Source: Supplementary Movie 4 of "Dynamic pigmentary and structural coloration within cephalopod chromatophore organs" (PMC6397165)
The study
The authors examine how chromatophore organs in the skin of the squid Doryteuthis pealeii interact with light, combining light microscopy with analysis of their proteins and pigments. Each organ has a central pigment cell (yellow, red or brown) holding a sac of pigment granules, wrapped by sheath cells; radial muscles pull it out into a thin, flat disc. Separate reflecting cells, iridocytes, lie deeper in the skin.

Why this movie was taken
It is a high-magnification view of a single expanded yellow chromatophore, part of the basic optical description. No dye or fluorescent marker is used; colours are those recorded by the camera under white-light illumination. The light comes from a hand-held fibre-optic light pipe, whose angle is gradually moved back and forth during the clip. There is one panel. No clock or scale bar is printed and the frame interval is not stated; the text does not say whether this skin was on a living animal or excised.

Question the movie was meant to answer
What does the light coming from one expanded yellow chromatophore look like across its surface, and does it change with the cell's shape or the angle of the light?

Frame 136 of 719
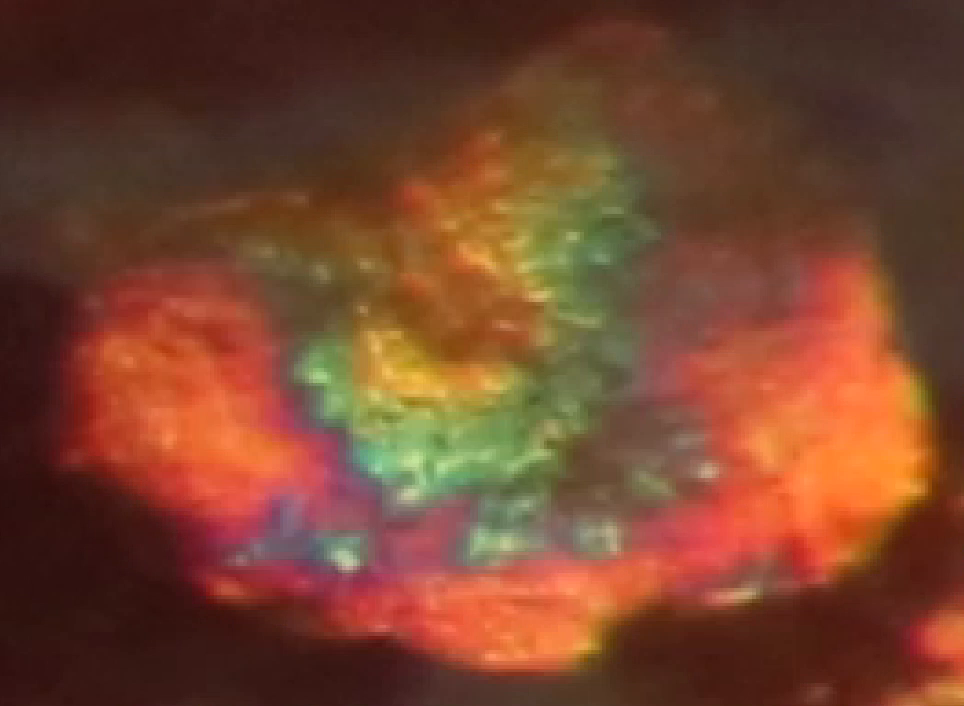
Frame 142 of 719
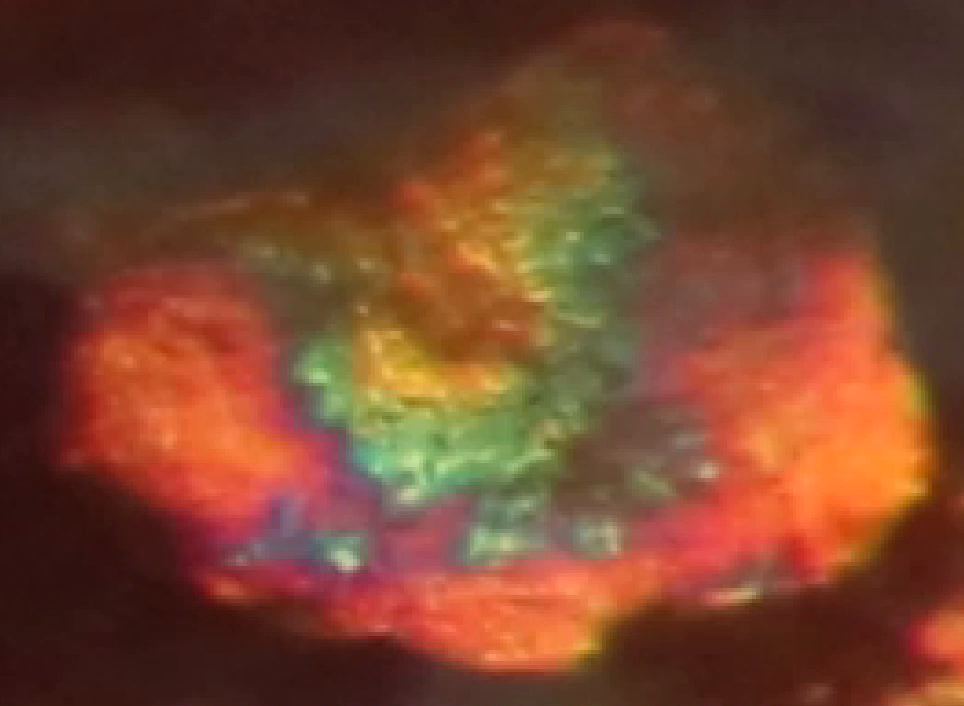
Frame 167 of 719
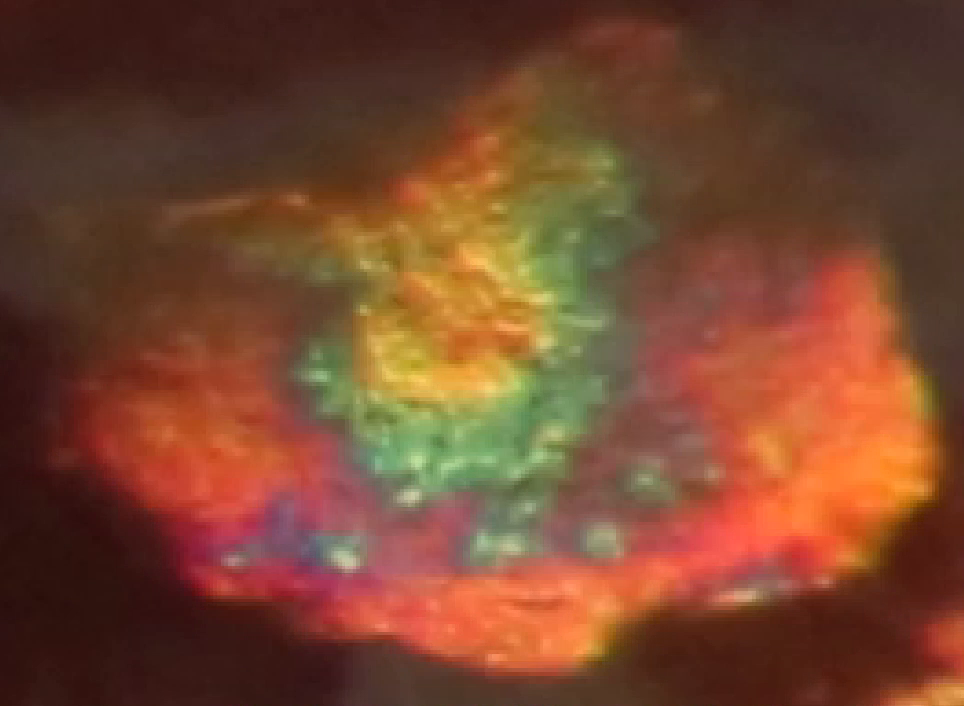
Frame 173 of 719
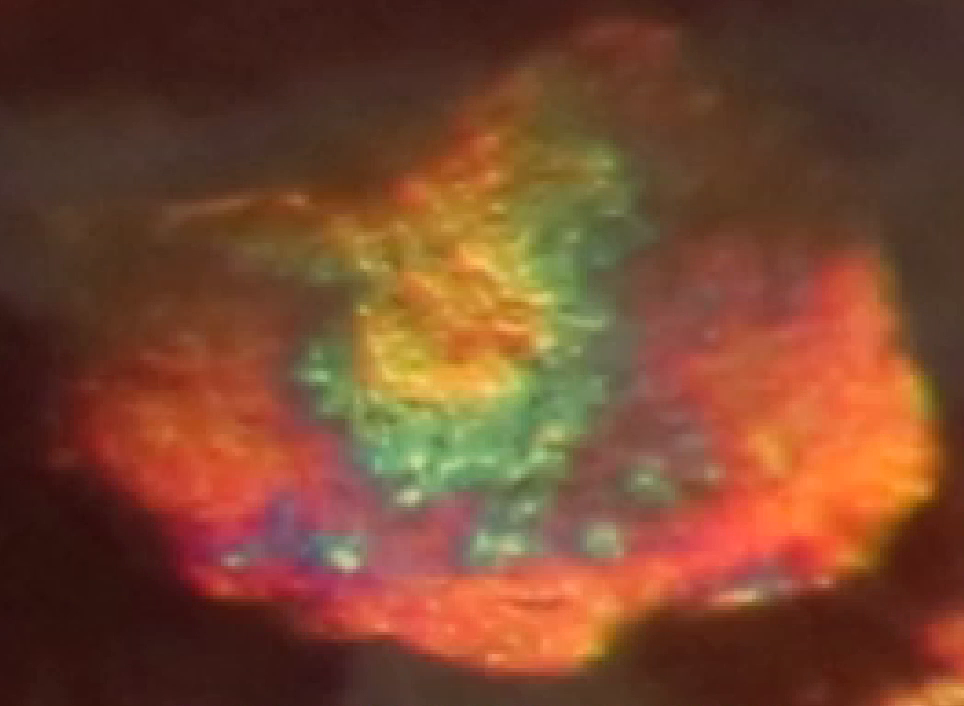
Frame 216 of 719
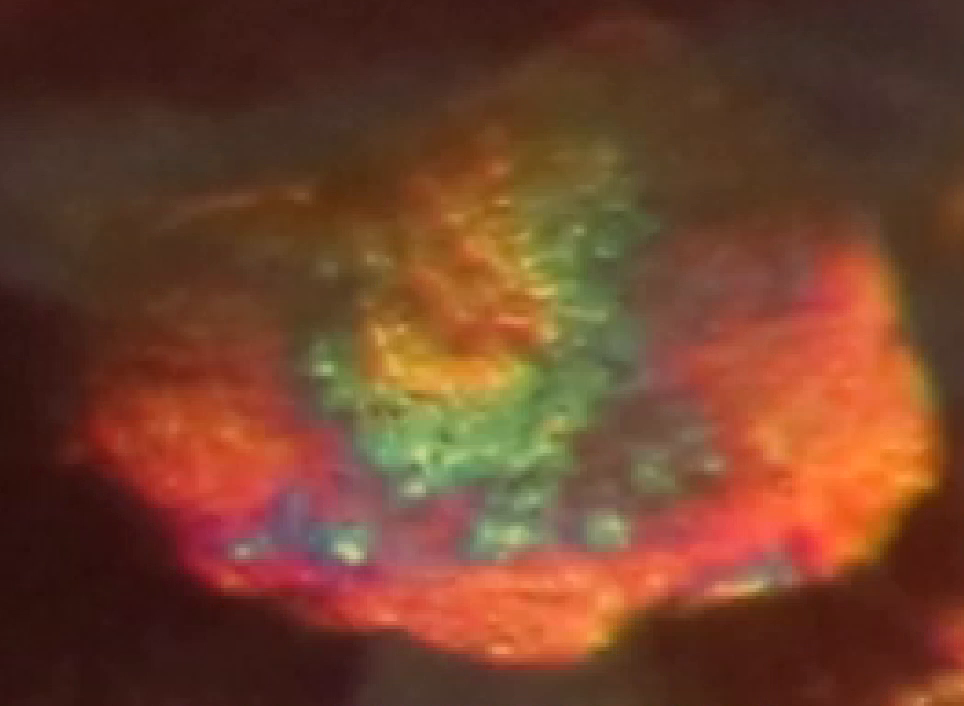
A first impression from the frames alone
Hue follows a few percent of organ stretch rather than the light-driven flare of the flank lobe. Seen: between 126 and 136-147 the crescent turns from orange to yellow and the glints from yellow-green to blue-green as landmarks spread. They stay shifted when the flank lobe dims (157-178). They drift back by about 209 and shift blueward again at 230-240 with no lobe flare. By contrast, the lobe flares at 80-93 while size and central hue barely change. My earlier notes put the area range at about 5%. Established: stretching a constant-volume layer thins it and shifts interference to shorter wavelengths; a pigment's absorption spectrum should not shift with stretch. Inference: the expanded organ contains a mechanically tuned reflector, so small muscle adjustments could fine-tune colour after the sac has opened. Light angle also changed at 126-136, so 216-243 is the cleaner evidence.

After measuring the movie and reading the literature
Squid colour cell's sheen shifts when slightly stretched
In the one yellow squid colour cell filmed, a rise of about 4-5% in area went with the shine of its middle moving from orange towards yellow and its inner ring from green towards blue-green, which fits a thin reflecting layer being stretched thinner; the paper's own movie caption already says hue follows deformation.

An expanded yellow chromatophore shines with rings of colour: orange in the middle, then green, blue and magenta, then an orange-red rim. The first reader claimed that hue follows small size changes rather than the flare of the flank lobe. In this one cell the covariation is real. Its cause is untested: light was not held fixed, and no stretch was imposed.

The file is a forward-and-backward loop of 35 distinct pictures. It contains three size changes, two rises and a fall, and hue followed in three of three. Central area rises by about 4.5%, relaxes, and rises again; independent landmarks agree. Green-to-red ratio follows area with r=0.97. The centre turns yellower and the green band bluer, while the outer beads lose green and turn magenta; the lobes hardly follow. One colour sequence sliding over fixed tissue fits a reflecting layer that thins when stretched, better than white balance or pigment dilution.

Several results limit this. At near-constant size, hue still wanders by 0.06, out of a total range near 0.28, and follows lobe brightness (r=0.70). Only two picture pairs differ in size at matched brightness. The final 1% fall in area brings almost no hue change. The largest rise coincides with a flare. The flare itself should not be called light-driven: it recurs every nine pictures, and neighbouring dark areas jump with it, so muscle twitches are possible. A changing surface slope is not excluded.

Elsewhere, one Movie 2 organ shrinks and runs from green through yellow and orange to red within six frames, while a neighbour keeps its hue. A second organ changes hue without a readable size change, and the first later changes hue with little visible size change as it dims. In Movie 3 patch hues mostly persist as lighting changes, less so at the extremes. Movie 5 was uninformative.

None of this is new in kind. The Movie 4 description says hues change as the chromatophore deforms slightly and not systematically with light angle, and proposes thin-film interference. The text models a blue shift on expansion, Fig. 3 plots hue during relaxation, and Fig. 2 shows that shine needs both angle and expansion. What remains is a slope, 0.03-0.055 in ln(G/R) per 1% area, from one cell. Fine-tuning of colour by muscle is inference; graded stretch with spectra at fixed light would test it.

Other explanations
1. Light angle alone: about 10%. For: hand-moved light, brightness-linked hue wander at constant size (r=0.70), coincidence of the main step with a flare. Against: that wander is 0.06 of a 0.28 range; the 211-229 rise shifts hue with no flare; Movie 3. The flare is not proven light-driven: it recurs every 9 pictures (frames 81, 137, 193) with abrupt onset and slow decay, and dark neighbouring areas jump with it. Pulsed muscle twitches are possible; local lobe strain was too noisy to decide.

2. Change of surface slope with expansion, altering the local angle: about 7% as sole cause. Not excluded by any measurement here.

3. Focus, magnification or white balance: about 1%. Dark background colour ranges are 0.05-0.09; sharpness against area r=0.35 in the centre and 0.57 at the rim. The grey wedge colour varied by 0.26, r=0.31 with area. Magnification cannot change hue; my direct test of it failed.

4. Pigment dilution as sole cause: about 2%. Opposite regional shifts argue against it; a part in the centre is possible.

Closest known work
PMC6397165 (source, opened): same cell, same claim, same proposed mechanism and sign. Left as new: only the strain-hue slope for this clip and the forward-backward structure of the file.
PMC3069962 (opened, passages): expanded black Sepioteuthis chromatophores make small motor-driven oscillations, fast expansion then slower retraction. Similar small size changes; nothing on hue in the passages read.
PMC8285536 (abstract only): reflectin films and multilayers in vitro, no living organ.
PMC9798961 and PMC11175256 (abstracts only): synthetic stretch-coloured materials.
No later strain-hue measurement in chromatophore organs appeared in my searches of the open literature; that is a limited search.

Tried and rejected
Counting later passes as repeats: mirrored copies.
Background edges as magnification control: failed, shifts hit the search limit.
Threshold area of the organ: follows brightness, unreliable.
Automatic Movie 2 organ area: mask leaks into neighbours, so size is by eye.
West lobe strain: too noisy.
Shift as a fraction of an interference order: poor profile fit, unused.
Matched-brightness, different-size pairs: only 2, too few.
Second Movie 2 organ: outline too blurred to size; inconclusive. Later frames of the first organ: hue goes green to mixed magenta at frames 310-326 with little visible size change while the shine dims, so light cannot be excluded there.
Movie 5: reflections too small.

